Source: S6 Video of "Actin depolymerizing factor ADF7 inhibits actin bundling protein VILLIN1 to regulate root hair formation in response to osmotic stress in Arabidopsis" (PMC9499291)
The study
The authors use Arabidopsis thaliana mutants and overexpression lines of ADF7 (an actin-depolymerizing factor) and VLN1 (a villin) to ask how these proteins affect actin filaments in roots, root hair formation and the response to osmotic stress.

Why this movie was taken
It is one of a set of time-lapse movies following individual actin filaments in epidermal cells of the root apex (elongation zone) in different genotypes. This one is from adf7-2, a T-DNA knock-out of ADF7. Filamentous actin is labelled with fABD2::GFP (green). Single panel, laser scanning confocal microscope, 100x oil objective, slice thickness 0.5 µm. The methods give one image every 3 s; the file has 8 frames, with a printed clock running from 402 s to 435 s, so the spacing in the file may differ. Coloured dots are drawn on the images; the paper does not explain them. A scale bar is shown without a label; the matching figure gives 10 µm, probably the same here.

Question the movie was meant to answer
How do individual actin filaments in an adf7-2 root cell behave over time, including relative to one another?

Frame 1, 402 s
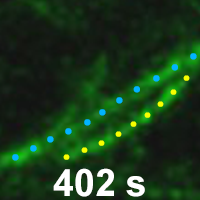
The cortical cytoplasm of an elongating root epidermal cell is threaded with actin filaments, single or bundled, which serve as tracks for myosin-driven transport and help organise growth. Filaments in plant cells are known to turn over within seconds to minutes: they elongate at their ends, are severed and depolymerised by ADF/cofilins, and are joined side to side by bundlers such as villins. VLN1 is known to bundle actin without calcium-dependent severing. In adf7-2, ADF7 is missing, so filaments might survive longer and have more time to meet and be bundled, although other ADFs probably still provide some turnover.

fABD2::GFP binds along filament sides, so its signal reports polymerised actin, and brighter stretches probably hold more filaments. Two actin strands, apparently the ones the authors traced with dots, now run in similar directions as separate structures. They lie closest at one end and are divided by a weakly labelled gap along much of their length. The longer strand is brightest toward its ends and faint midway; the shorter one fades out at its far end, where it may stop or leave the thin optical slice. Fainter actin branches off beside the longer strand. Whether either strand is a single filament cannot be resolved here, and one frame cannot show whether they are approaching each other.

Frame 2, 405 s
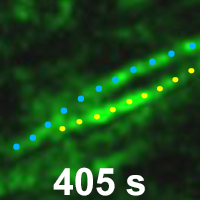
The two actin strands appear to swing sideways together rather than change length. If the authors' tracing is right, they move about 20 pixel-widths of image midway, some 3.5 µm if the bar is 10 µm, in 3 s. The shorter strand keeps nearly the same traced length, so there is no clear elongation, shortening or severing gap.

This sideways step is about as large as the strands' spacing, so the shorter strand arrives where the longer one lay midway. An alternative is that the longer strand stayed, a new one came into the slice beside it and the shorter one faded; weak actin does remain where the shorter one was. The smaller shifts at one end favour the tracing. Nearby actin does not move this far, so root drift cannot explain it all. Myosin-driven streaming dragging the network could.

The traced pair also changes shape: the shorter strand straightens, the longer one bows away, and their closest approach moves to the opposite end, where they nearly meet in a narrow fork. Such a contact could be where bundling starts, but an overlap in projection would look the same. fABD2::GFP brightens strongly along the shorter strand, but also in the longer strand and surrounding actin, so a focus shift probably contributes and polymerisation cannot be inferred.

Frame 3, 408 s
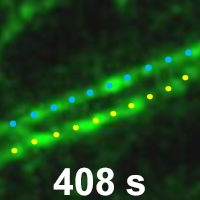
The two actin strands part instead of zipping together: the narrow fork seen 3 s ago has opened, and they now run nearly parallel with a gap along most of their length. The longer strand has lost its bow, so it was probably pulled taut or released from a side attachment, perhaps by myosin. That weakens the earlier suggestion that the fork was the start of bundling, although faint actin still links the strands near where they met.

The shorter strand is now traced well past its former end. Growth is unlikely to account for this: if the bar is 10 µm, it would need about 3 µm/s, against 1.6–1.8 µm/s reported for plant cortical filaments (PMC13280191). The added stretch lies almost where the longer strand's tail lay before, so the two may have overlapped there and peeled apart, or an existing stretch may have come into focus.

fABD2::GFP has become patchier along the shorter strand. One stretch toward the opposite end, clearly labelled 3 s ago, has lost roughly half its signal while the strand beyond it is brighter. Local severing or loss of filaments could do this, as could that stretch dipping out of the thin slice. The surrounding faint actin also fades, which favours focus.

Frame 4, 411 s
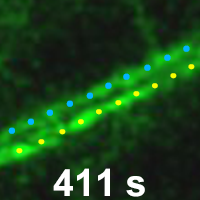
The two actin strands now draw closer along most of their length, mainly because the formerly shorter strand moves sideways toward its partner, which largely holds its course. Their separation narrows by about a third midway but less near the ends, so this is not whole-cell drift. Myosin pulling or cytoplasmic flow could push one strand toward the other, while crosslinkers such as VLN1 might hold them once close. Neither is labelled here.

The gap is partly filled with weak fABD2::GFP, including oblique bridges near one end, which could be fine filaments linking the strands or blur from actin at another depth. A dark gap persists midway, so they have not bundled, and the parting seen 3 s ago was a reversible fluctuation.

The longer strand loses its bright mid-length patch yet stays continuous, so filaments probably shifted or left focus rather than being severed. A faint side filament now meets this strand, probably having moved into the optical slice, although rapid growth is possible.

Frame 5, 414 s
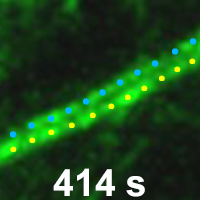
The two actin strands come together from one end, as they would if zipping into a bundle. Near that end both move inward and their separation falls by roughly 40%. Farther along it narrows only slightly, and at the opposite end the pair mostly shifts sideways together. Whole-cell drift cannot explain this uneven closure. Myosin pulling or cytoplasmic flow may bring the strands within reach, after which crosslinkers, possibly VLN1, could extend the contact, though neither is visible here.

fABD2::GFP now fills much of the former gap at the closing end, and the fainter strand brightens there. Filaments crowding together would do this, but so would refocusing or blur. Small dark pockets still separate the strands midway, so bundling is at most partial, and an earlier approach reversed within seconds.

Both strands stay continuous. The stretch of the shorter strand that dimmed at 408 s is labelled again, so it was not a lasting severing gap. The faint side filament seen 3 s ago is still there away from the strands, but its stretch next to them has faded. That part may have left the optical slice, detached or been lost by severing or depolymerisation.

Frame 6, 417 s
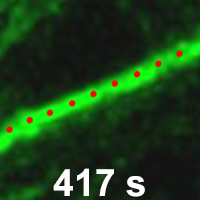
The two actin strands have come together into what looks like one bundle, going from side-by-side tracks to a single narrow strand within 3 s. The dark pockets between them disappear, and fABD2::GFP is concentrated into one brighter band, narrower than the pair but wider than either strand alone, now traced by the authors as one line. Its signal, summed across the width, is about that of both strands together just before, even though the brightest actin is clipped. Filaments brought together sideways would do this without new polymerisation. If one strand had simply left the slice, the signal should have dropped, unless refocusing brightened the other to match.

Toward the end that was closing first, both strands shift the same way, but the trailing one travels farther and catches its partner. Myosin pulling or streaming probably supplies the motion, and crosslinkers such as VLN1 could hold the contact.

Contrary to the simple zipper suggested earlier, that end is still ragged: a short, bright spur juts from the bundle, perhaps unmerged actin. The opposite end is also looser and patchier. No severing is visible. Whether the bundle lasts matters, since the earlier approach reversed.

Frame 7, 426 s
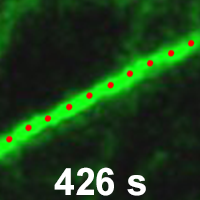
The two actin strands are still together at the next look, 9 s later, and their union now looks more complete. They form one continuous strand with no dark pockets, whereas the earlier approach had come apart 3 s later. What happened in between was not shown, but this favours a crosslinked bundle over a chance crossing. VLN1 or another bundler could hold it, though none is labelled, and strands overlapping in depth remain possible.

The ragged end has tidied up: the short spur is gone and the strand there is smooth. The spur was probably drawn into the bundle, though it could have depolymerised or left the slice. fABD2::GFP has also evened out at the looser, patchy opposite end, as if filaments there packed in later. About a third of the bundle is clipped at full brightness, so the signal cannot show whether filaments were added. A faint side filament again reaches the bundle, close to where one met the longer strand at 411 s, and the bundle is slightly thicker there; it is probably the same filament, touching again or back in the slice.

The bundle straightens and tilts by about 4°, its ends shifting in opposite directions while its middle barely moves. Tension from myosin or streaming could do this, as could slight root rotation. No severing is visible.

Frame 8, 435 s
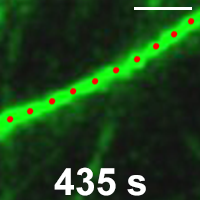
The two actin strands stay joined and now move as a single bundle, 18 s after they were first seen merged. The whole bundle shifts sideways between these frames, 9 s apart. No dark gap reopens and no break appears, which strengthens the case for crosslinking over a chance overlap, although two strands stacked in depth remain possible.

The bundle also bends: both ends travel about twice as far as its slowest stretch, leaving a shallow bow. Root drift may add to the movement but cannot explain this bending. Myosin pulling or streaming probably moves the bundle; myosin XI is known to buckle plant actin filaments (PMC13280191). The slowest stretch lies off-centre, close to where the side filament met the bundle 9 s ago, so an attachment there may be holding it back. Small irregularities along its edge there could be attached actin, or filaments not fully packed in.

At one end the bundle widens and turns sharply, perhaps bending or starting to splay. A faint separate strand becomes clearer nearby, through growth or refocusing.

Persistent bundling would fit reduced ADF7 turnover, but wild-type actin strands filmed in the same study also bundle, so this one event cannot show it.

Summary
Actin strands in an elongating root epidermal cell are carried about by myosin and cytoplasmic flow, lengthened by polymerisation, cut by ADFs and tied together by bundlers such as villins. In this adf7-2 cell, fABD2::GFP shows two neighbouring strands, each perhaps already several filaments, turning into one. From 402 to 411 s they shift sideways and change shape. They nearly touch at one end at 405 s, part at 408 s and approach again at 411 s. The first step is so large that which strand is which rests on the authors' tracing. At 414 s the gap narrows unevenly, most strongly at one end. By 417 s the dark pockets are gone and one brighter band remains, carrying about the summed signal of both strands. It is unsplit along its traced length at 426 and 435 s, smoothing, tilting and finally bowing as one unit. One stretch dims at 408 s but recovers by 414 s, so no lasting severing gap appears. Lateral movement probably brought the strands together and crosslinkers probably held them, but neither myosin nor a bundler is labelled.

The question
Partly answered. Relative to one another, the two strands behave as a bundling pair: separate at 402–411 s, closing at 414 s, one band at 417 s, and still together at 426 and 435 s. The 408 s frame shows that proximity alone did not hold them. Lasting shared movement and conserved signal favour true bundling, though strands stacked in depth, or loss of one strand masked by refocusing, remain possible. Individual filaments cannot be resolved, and growth or shrinkage cannot be separated from focus changes. In companion movies, a wild-type (Col-0) pair zips together from one end over about 15 s, whereas a vln1-2 pair keeps its fork unchanged for 57 s and an adf7 vln1 pair stays traced as two strands for 39 s. That fits a need for VLN1, but bundling itself is not peculiar to adf7-2. One chosen event per genotype gives no frequency or filament lifetime, so this movie cannot attribute the behaviour to losing ADF7.

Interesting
1. The strands close fast. If the bar is 10 µm, their midway separation falls from about 4.5 µm at 408 s to about 2.5 µm at 414 s, then vanishes within 3 s, at least 0.8 µm/s. That is well below the 7 µm/s measured for a tobacco myosin XI (PMC3437519), so myosin-driven motion is plausible; confidence is moderate. Test: myosin XI mutants or inhibitors, with faster imaging.

2. The merged band is about 1.4 times as wide as one earlier strand, partly through clipping, and holds roughly the signal of both. This favours packing of two strands over loss of one; confidence is moderate, as focus can also change brightness. On the same scale each strand is about 2 µm wide, too broad for a single filament and up to about twice the finer strands in the Col-0 movie, so these are probably already bundles or blurred, and the scale needs checking. Test: unsaturated z-stacks comparing summed fluorescence before and after.

3. The bundle bows at 435 s, moving least close to where a side filament met it at 426 s. That filament, or the cortex, may tether it; confidence is low to moderate. Test: label membrane or ER alongside actin, and cut the side filament by laser to see whether the bundle is released.

